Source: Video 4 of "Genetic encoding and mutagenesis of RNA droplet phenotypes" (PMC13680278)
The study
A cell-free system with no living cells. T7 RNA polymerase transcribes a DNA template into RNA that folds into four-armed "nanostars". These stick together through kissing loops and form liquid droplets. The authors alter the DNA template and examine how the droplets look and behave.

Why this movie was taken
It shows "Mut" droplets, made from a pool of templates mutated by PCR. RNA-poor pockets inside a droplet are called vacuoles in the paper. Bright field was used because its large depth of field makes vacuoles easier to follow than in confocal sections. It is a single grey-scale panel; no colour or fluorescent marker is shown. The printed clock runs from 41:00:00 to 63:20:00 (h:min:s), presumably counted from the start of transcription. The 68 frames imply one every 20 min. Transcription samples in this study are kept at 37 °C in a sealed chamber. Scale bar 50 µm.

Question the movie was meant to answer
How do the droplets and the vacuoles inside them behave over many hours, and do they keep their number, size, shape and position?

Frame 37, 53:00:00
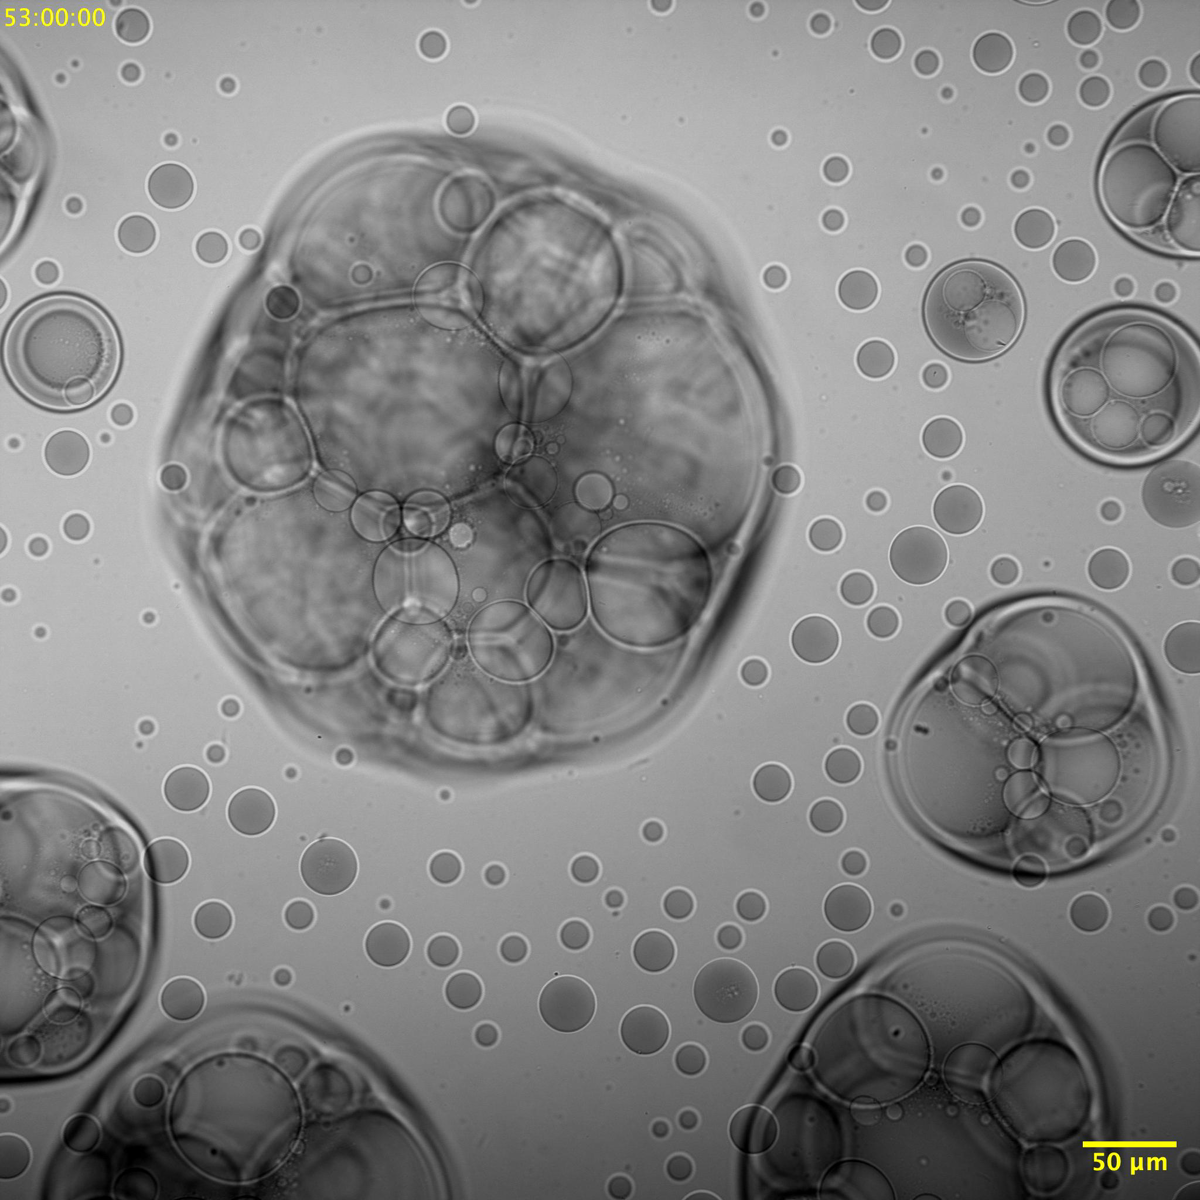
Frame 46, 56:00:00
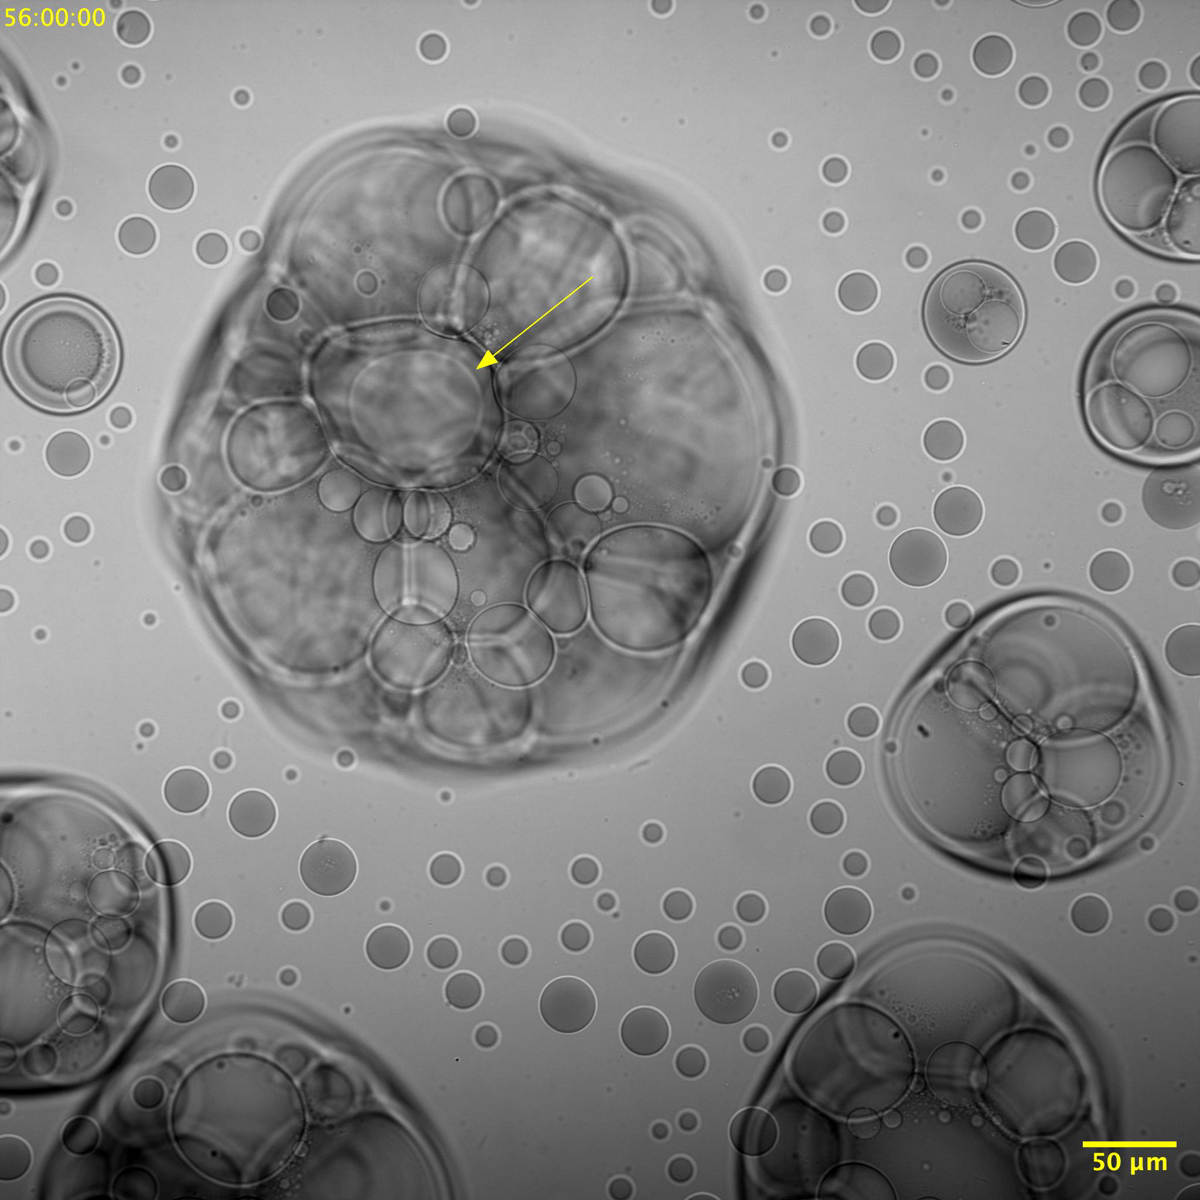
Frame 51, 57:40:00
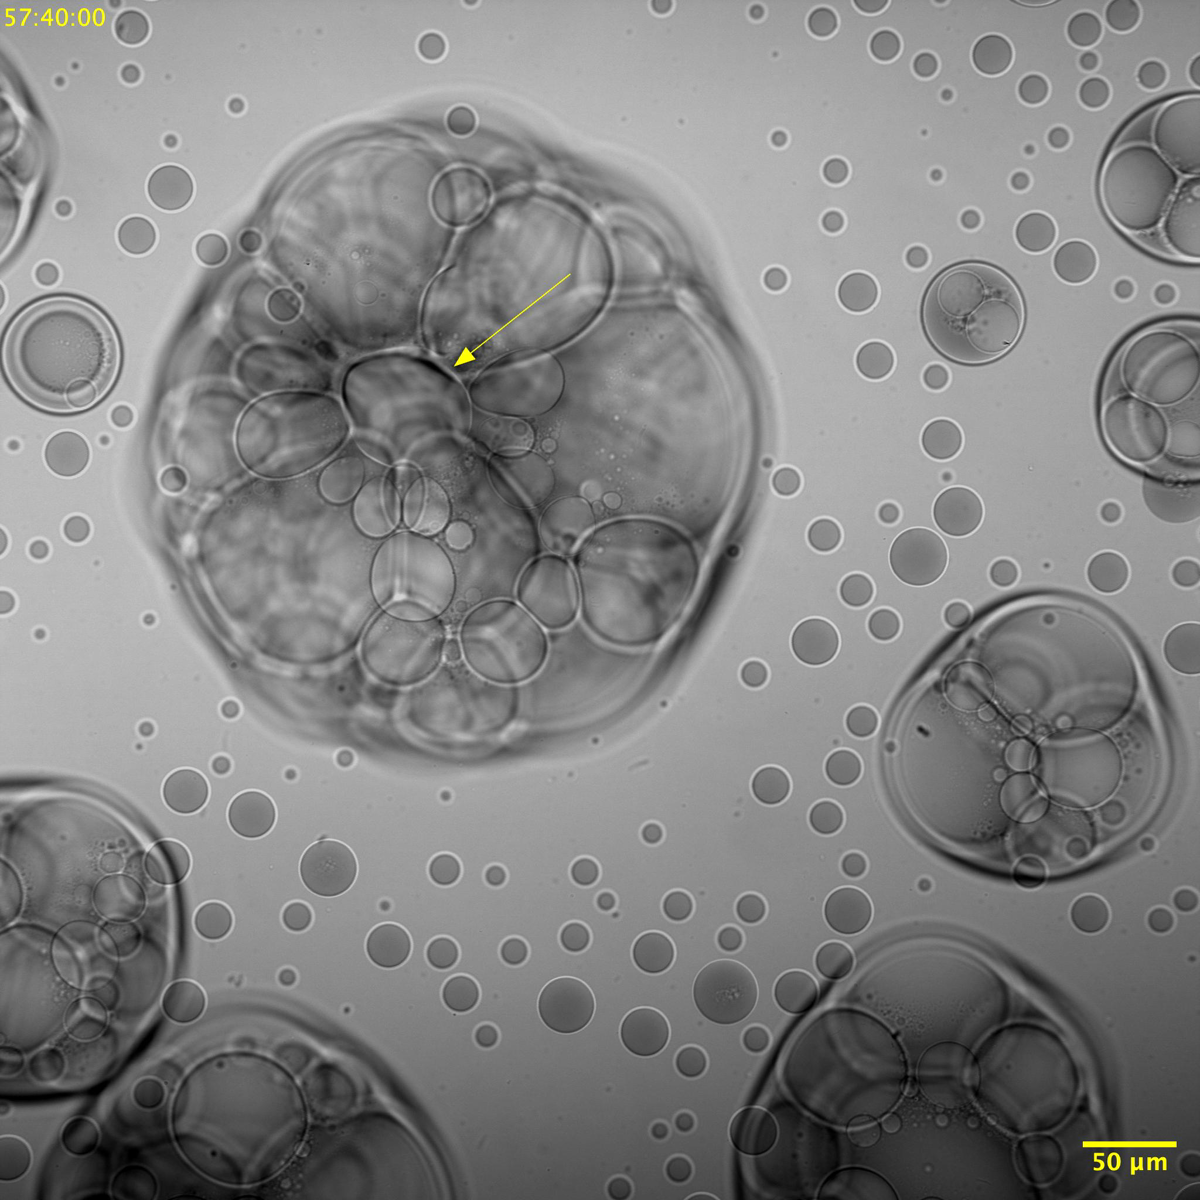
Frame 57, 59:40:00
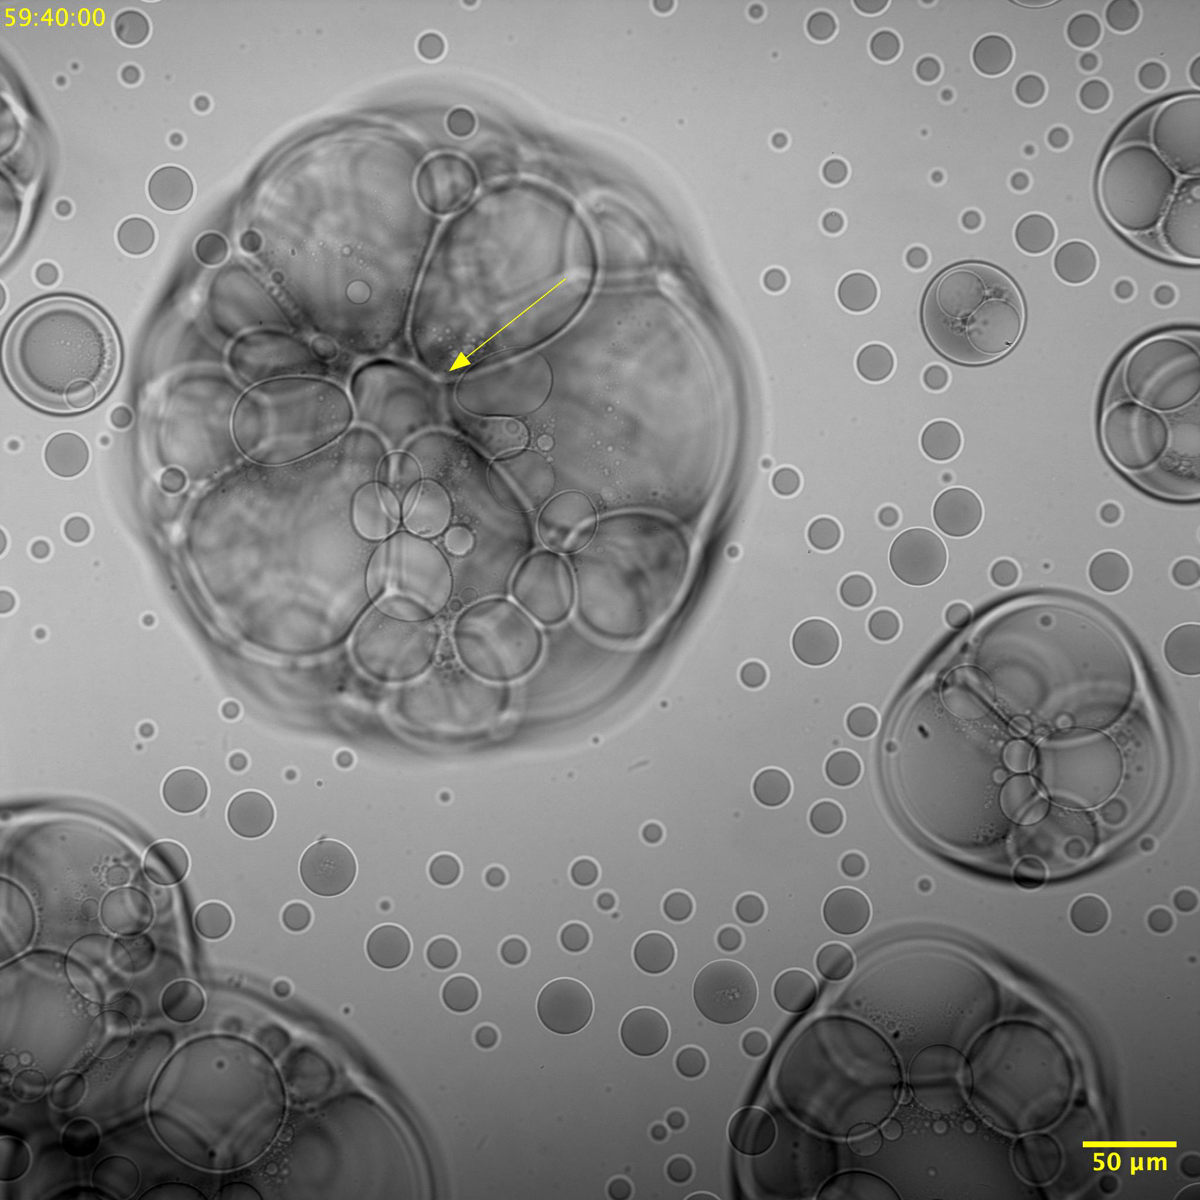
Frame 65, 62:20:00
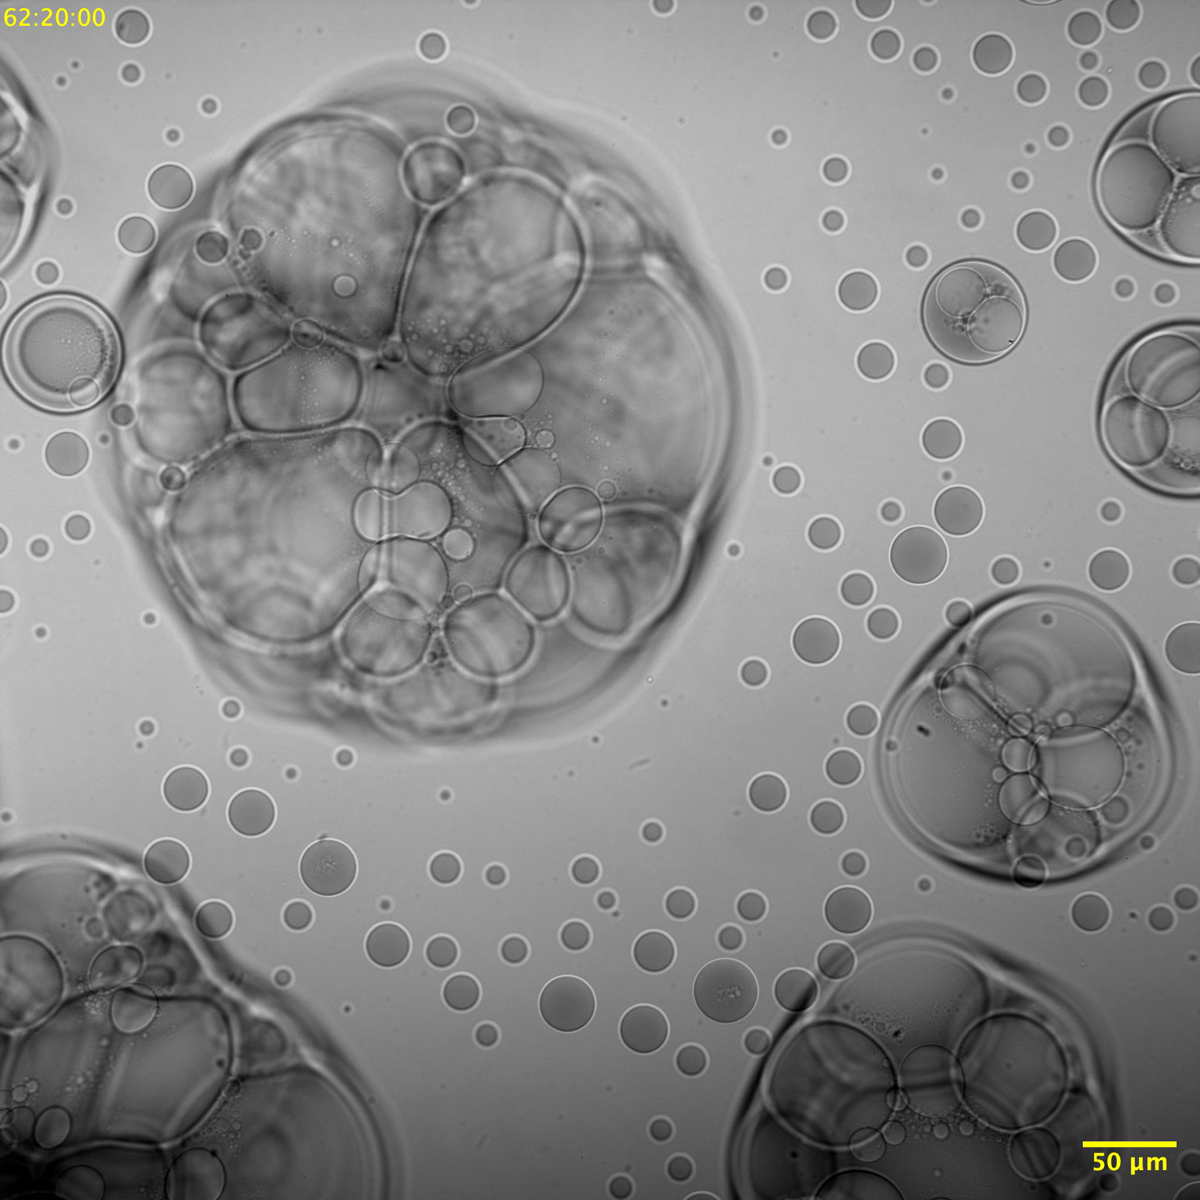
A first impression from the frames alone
Film over the largest vacuole opens over tens of minutes, and the droplet appears to lose less area than full drainage predicts. Frames: a ring about 30 µm wide at 55:40 is about 70 µm wide at 56:00 and reaches the vacuole wall by about 56:40, while the roughly 120 µm vacuole shrinks and the droplet's projected area falls by about 1.5-2%. The authors' arrow marks this vacuole, so the event itself is not new; its mechanism and volume budget may be. Inference: the rim moves about 1 µm/min, so opening looks controlled by RNA viscosity rather than inertia. Losing a 120 µm sphere from a droplet a little over 300 µm wide should remove about 5-6% of volume, or about 3-4% of projected area if shape were kept. The smaller loss suggests that drainage was incomplete, that some fluid passed to a vacuole at another height, or that the droplet flattened as it drained.

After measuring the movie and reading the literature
Large vacuole bursts and its droplet starts moving
In one RNA droplet, a watery pocket about 120 µm wide opens through a widening hole and empties over hours; the droplet shrinks by at least what emptying to the outside predicts, so there is no missing volume, and from that moment it creeps about 30 µm towards the side where the pocket was.

This rests on one rupture in one droplet, and outflow was never imaged: no z-stack or dye exists.

A large RNA droplet in this movie is packed like a foam with watery pockets. Its central pocket, about 120 µm across, is present for all 14.7 hours filmed beforehand. Between 55:20 and 55:40 a faint circle appears on it: about 30 µm wide at 55:40, 65-70 µm at 56:00, and at the pocket wall by 56:40. The pocket's outline falls from 12,499 to 5,379 µm² in 40 minutes and almost vanishes by the end. The opening is real.

The claimed shortfall is not. The droplet had been growing about 0.4% in area every 20 minutes. Its outline drops 1.7% in the first frame, the reader's figure, but reaches -3.6% by 57:40, or -5.8% against the growth trend. A fully emptied sphere predicts 2.3-3.9%. No hidden reservoir is needed; the trend-corrected loss is even too large, so shape change probably contributes.

The speed argument holds in order of magnitude. The rim moves 0.8-1 µm/min, 3-4 times the authors' capillary velocity for mutant droplets (0.26 µm/min), while inertial retraction would be about 100,000 times faster. With one resolved interval, exponential and linear growth cannot be told apart.

What did the pocket open into? The authors call it a fusion event involving a large vacuole and tell reviewers that vanishing vacuoles mostly fuse or leave focus. Their other marked example behaves as fusion should: two pockets become one and nothing is lost. Here the pocket disappears, the two traceable neighbours gain little, and the droplet shrinks. Opening to the outside reads better, but three neighbours could not be traced and a hidden merger is not excluded.

One feature went unmentioned. The droplet's slow drift reverses in the frame after the ring appears. Outline and internal features then travel 28-36 µm left and upwards over almost seven hours, while one control droplet and the background move 2 µm or less. The direction lies within 7-16° of the emptied pocket's offset from centre. Early motion is partly inward convergence. In enzyme-digested DNA nanostar droplets, popping moves droplets away from the vacuole, at 29-176 nm/s rather than about 2 nm/s. Simple jetting therefore does not fit; the cause is untested.

The paper explains movement by vacuole growth and stresses that vacuoles persist during motion. This single event suggests that losing one may also move a droplet. No second burst was found in three other movies, sampled coarsely. Bursting vacuoles are known in nanostar liquids, so this is a new case of a known kind.

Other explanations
1. Fusion with another vacuole above or below, the authors' label ('a fusion event involving a large vacuole'): about 16%. For: a ring could also be a widening neck; no z-stack; large neighbours untraced. Against: volume vanishes from the projection, neither traced neighbour gains it, the droplet contracts. The merged cavity would have to be hidden at another height and the droplet become taller.
2. Incomplete drainage, hidden transfer or flattening needed to explain a deficit (the reader's): about 5% (may overlap with 1). The deficit came from using only the first 20 min and ignoring growth. Flattening would enlarge projected area.
3. Focus change, stage drift or splice: under 2%. Background droplets stay within about 1 px; the control droplet shows no kink.
4. Rapid dissolution without rupture: about 1%; does not give a discrete expanding ring.
MOTION: (a) loss of the vacuole unbalances contact with the slide, so the droplet rolls or creeps; (b) outflow on the far side pushes it; (c) attraction to nearby droplets, one of which it overlaps by f66; (d) part is inward convergence and outline change. Not separable. Large droplets in this movie also move when they fuse with others, without any rupture. Onset in the same frame favours a rupture-linked cause (about 75%), n = 1.

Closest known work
PMC10275875 (opened at the relevant sections; Saleh et al. 2023), the nearest: DNA nanostar droplets digested by restriction enzymes grow vacuoles that pop at the surface, deflate, and often drive motion at 29-176 nm/s. Same: nanostar liquid, opening to the outside, motion starting with deflation; they also note that not all pops move the droplet. Different: enzyme digestion rather than transcription; pore estimated at a few hundred nm and resealing, here a ring about 70 µm wide is seen; motion there is away from the popped vacuole, here towards it and about 1.5-2 nm/s by centroid; growth there lasts minutes, here the vacuole is present for all 14.7 h filmed before rupture. Left as new: the wide slow hole and the direction, in 1 event.
PMC9648340 (not opened, abstract only): hole opening in ruptured bubbles of complex fluids; same physics, not condensates.
PMC13680278 (opened) is the source.
PMC11289419 (not opened, abstract only): RNA nanostar condensates; the abstract shown mentions no vacuoles.

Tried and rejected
First outline tracker followed inner walls and halo and was discarded; a second outer-edge tracker was checked by overlay and used. Its frames 66-68 are rejected because a neighbouring droplet overlaps the edge. Traces of the right, left and lower-left neighbours failed by overlay and are not used. Phase correlation excluded stage drift. Coarse by-eye search of SV2 and SV3 found no second burst. Not tested: whether other ruptures or fusions are followed by motion in the same direction.

